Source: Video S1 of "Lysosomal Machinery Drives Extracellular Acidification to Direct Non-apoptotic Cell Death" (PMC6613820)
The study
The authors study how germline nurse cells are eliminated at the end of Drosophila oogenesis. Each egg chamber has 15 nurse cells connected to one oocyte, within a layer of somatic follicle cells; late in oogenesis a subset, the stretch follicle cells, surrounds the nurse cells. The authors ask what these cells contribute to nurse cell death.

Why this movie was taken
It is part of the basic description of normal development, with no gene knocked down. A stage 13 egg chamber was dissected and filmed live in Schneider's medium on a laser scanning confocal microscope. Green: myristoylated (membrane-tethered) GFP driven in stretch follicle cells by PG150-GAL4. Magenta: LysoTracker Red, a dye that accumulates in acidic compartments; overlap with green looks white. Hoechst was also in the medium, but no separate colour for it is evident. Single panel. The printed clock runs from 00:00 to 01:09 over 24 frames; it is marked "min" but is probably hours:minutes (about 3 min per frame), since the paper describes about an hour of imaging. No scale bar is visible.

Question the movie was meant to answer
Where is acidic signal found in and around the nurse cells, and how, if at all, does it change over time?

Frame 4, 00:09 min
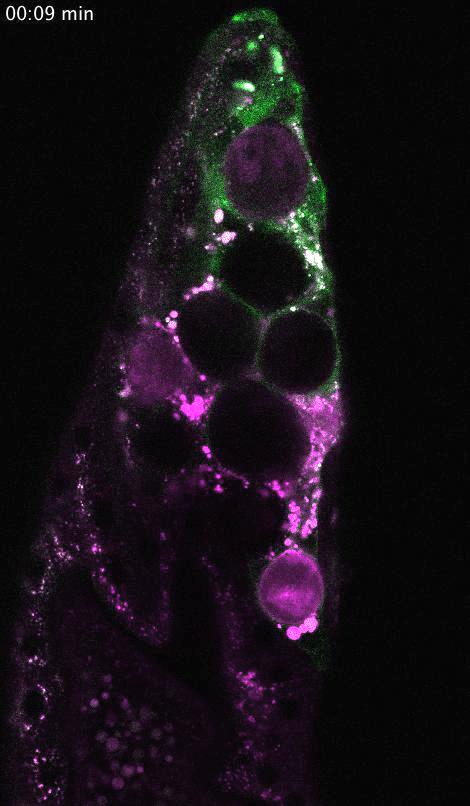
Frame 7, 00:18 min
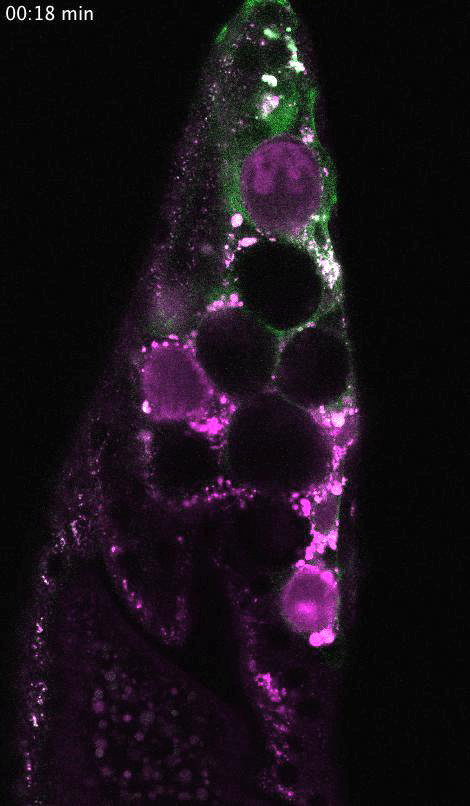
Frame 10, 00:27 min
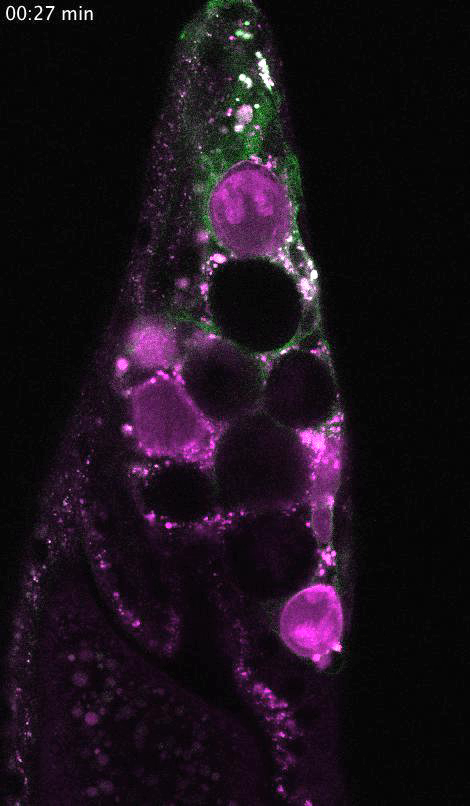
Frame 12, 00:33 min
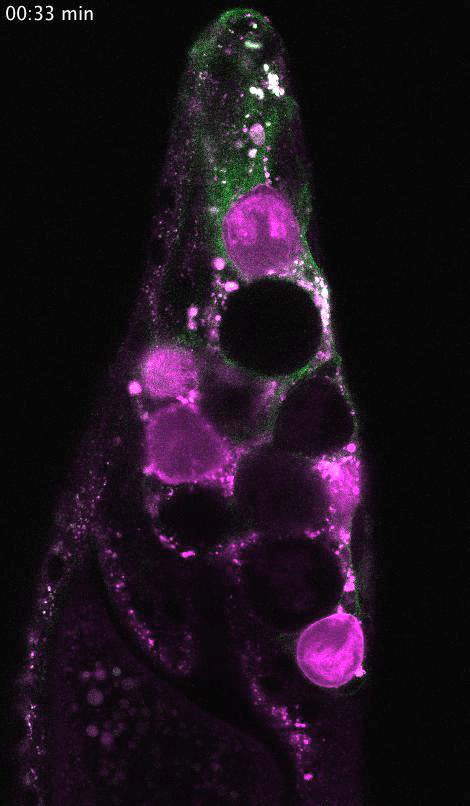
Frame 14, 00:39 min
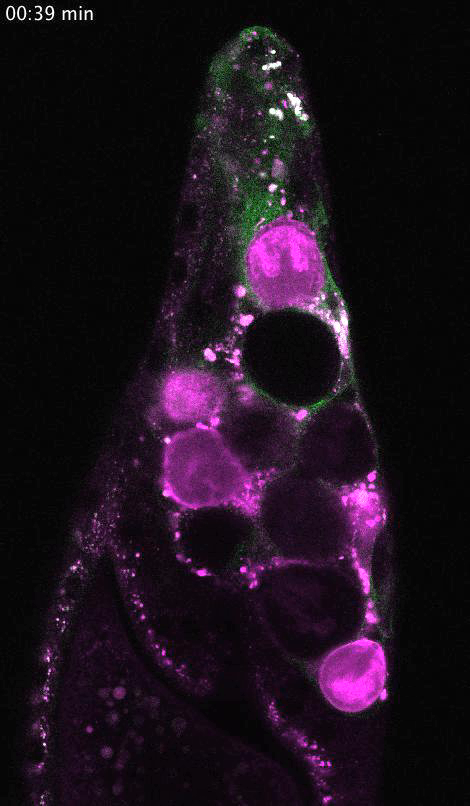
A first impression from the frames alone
The brightest clump of acidic vesicles disperses as the neighbouring flank remnant starts to gain dye. Seen: a compact, very bright clump beside the inner flank remnant persists from 00:00 to about 00:18, elongates, breaks into smaller puncta by about 00:24 and becomes a fine granular zone or is gone by about 00:30-00:33. The flank remnant is level until about 00:18 and then begins to climb. Inference: the clump may fuse with, or discharge toward, this remnant, which would be a local vesicle-to-remnant step. The plane is also shifting at this time, so loss from focus is a serious alternative. The notes record the remnant's rise but not its coincidence with the clump's loss.

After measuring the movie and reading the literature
Acidic clump fades; link to neighbour unproven
One bright cluster of acidic vesicles between dying fly nurse cells gives way to fine grains in the filmed slice, but one slice cannot show whether it broke up or left focus, and the neighbouring nurse cell remnant did not brighten in step with its loss.

The needed test, a fast z-stack with an unsaturated clump, cannot be run on this single-plane movie, and the tests of a link to the remnant came out against it. Everything below concerns one clump and one flank remnant in one egg chamber.

Late in fly oogenesis nurse cells acidify one after another while stretch follicle cells carry acidic vesicles. The first reader proposed that one bright clump breaks up just as the remnant beside it starts to fill.

Seen: the clump is compact to frame 6, looser in 7-8, and replaced by sharp fine grains in 9. Saturated pixels fall from 324 to 142 by frame 8 and 17 in frame 9. The grains last at least to frame 15.

The claimed timing is wrong in detail. The remnant was already rising gently, from about 60 to 70 in frames 2-6. It was nearly flat while the clump went (72.1, 72.2, 74.4) and stepped up at frame 11. The steep rise follows by 3-6 min. Correlations of loss with gain are negative at lags 0, 1 and 3 and +0.11 at lag 2, none significant. The top remnant, not beside this clump, shows a similar bend. Of three nuclei bordering the gap, two gain dye near this time and one does not. The remnant's clump-facing side does brighten in frames 7-9, though stray light from the grains could do that.

Cause is untested. A depth change is suggested by a remnant entering view, a growing section of the upper nucleus and fewer puncta. Other measurements oppose a general shift at that step: tissue around the clump correlates normally (0.918), only 3 of 19 bright clusters fell below half, and the nearby darkL nucleus kept its radius. I therefore only narrowly prefer a local plane change (45%) to real break-up (42%). Discharge into the remnant is about 10%.

Figure 1A-E of the source is this egg chamber: clump at 0 and 15 min, no compact clump at 30. Figures 2-4 and the graphical abstract do not show it; supplementary figures were unavailable. The text reports mobile vesicles but times no cluster. A 2025 review leaves uptake versus release unresolved; lysosomes fusing around germ cells have been filmed in testis. What remains new is the timing of one clump, an ordinary example of reported vesicle dynamics or of loss from the plane.

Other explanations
(1) Real in-place break-up or rearrangement of mobile acidic vesicles, not feeding the remnant, about 42%. FOR: loosening in frames 7-8, sharp grains of similar footprint after, normal local correlation, 16 of 19 other clusters kept; source describes mobile vesicles. AGAINST: coincident depth-type changes.
(2) Fusion or discharge toward the flank remnant, about 10%. FOR: steep rise 3-6 min later; clump-facing side brightens in frames 7-9; 2 of 3 bordering nuclei rise near that time. AGAINST: core flat during loss, earlier gentle rise, no positive correlation at lags 0, 1 or 3 and only +0.11 at lag 2, darkL unfilled; the top remnant, not beside this clump, brightens 23 to about 185 by frame 16 with a similar fitted bend (frame 9).
(3) Dye leak, pH loss or phototoxicity in the clump, about 3%. AGAINST: overall LysoTracker keeps rising and most other clusters persist.

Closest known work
Nearest: PMC6613820 (opened, source). Same movie; mobile acidic vesicles before nurse cell acidification. What is left as new is only the timing of one clump's loss against one remnant, and it does not support a link.
PMC12716865 (opened, passages): review; undetermined whether the acidic vesicles take up nurse cell material or release content, live imaging needed. Same question, no cluster timing in the passages read.
PMC8228772 (opened, passages): review arguing against lysosome-membrane fusion supplying both acid and CP1.
PMC9205596 (opened, passages): fly testis, cyst-cell endosomes and lysosomes fuse around live germ cells, filmed live. Same kind of idea; different organ, by engulfment.
PMC4878183 (not opened, abstract): macrophage lysosome exocytosis onto dead adipocytes.

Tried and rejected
My first reading, a field-wide focus shift at 60%, was narrowed: the ring-correlation and cluster-survival tests went against a field-wide change at 8-9. The right-strip recovery (239 to 579 saturated pixels, frames 9-16) is not used as focus evidence because its window takes in a brightening remnant; the oocyte-block dip (20 to 15 to 19) is not used because that window is fixed while tissue moves. Flood-fill remnant area leaked. Raw gap signal stayed at 219-247k in frames 6-12 but overlaps the remnant. In-plane displacement did not explain remnant steps (rho 0.28, p 0.31). DarkMid radius is unreliable as its edge loses contrast. Vesicle ownership could not be assigned: green there is weak and partly from the magenta rendering.

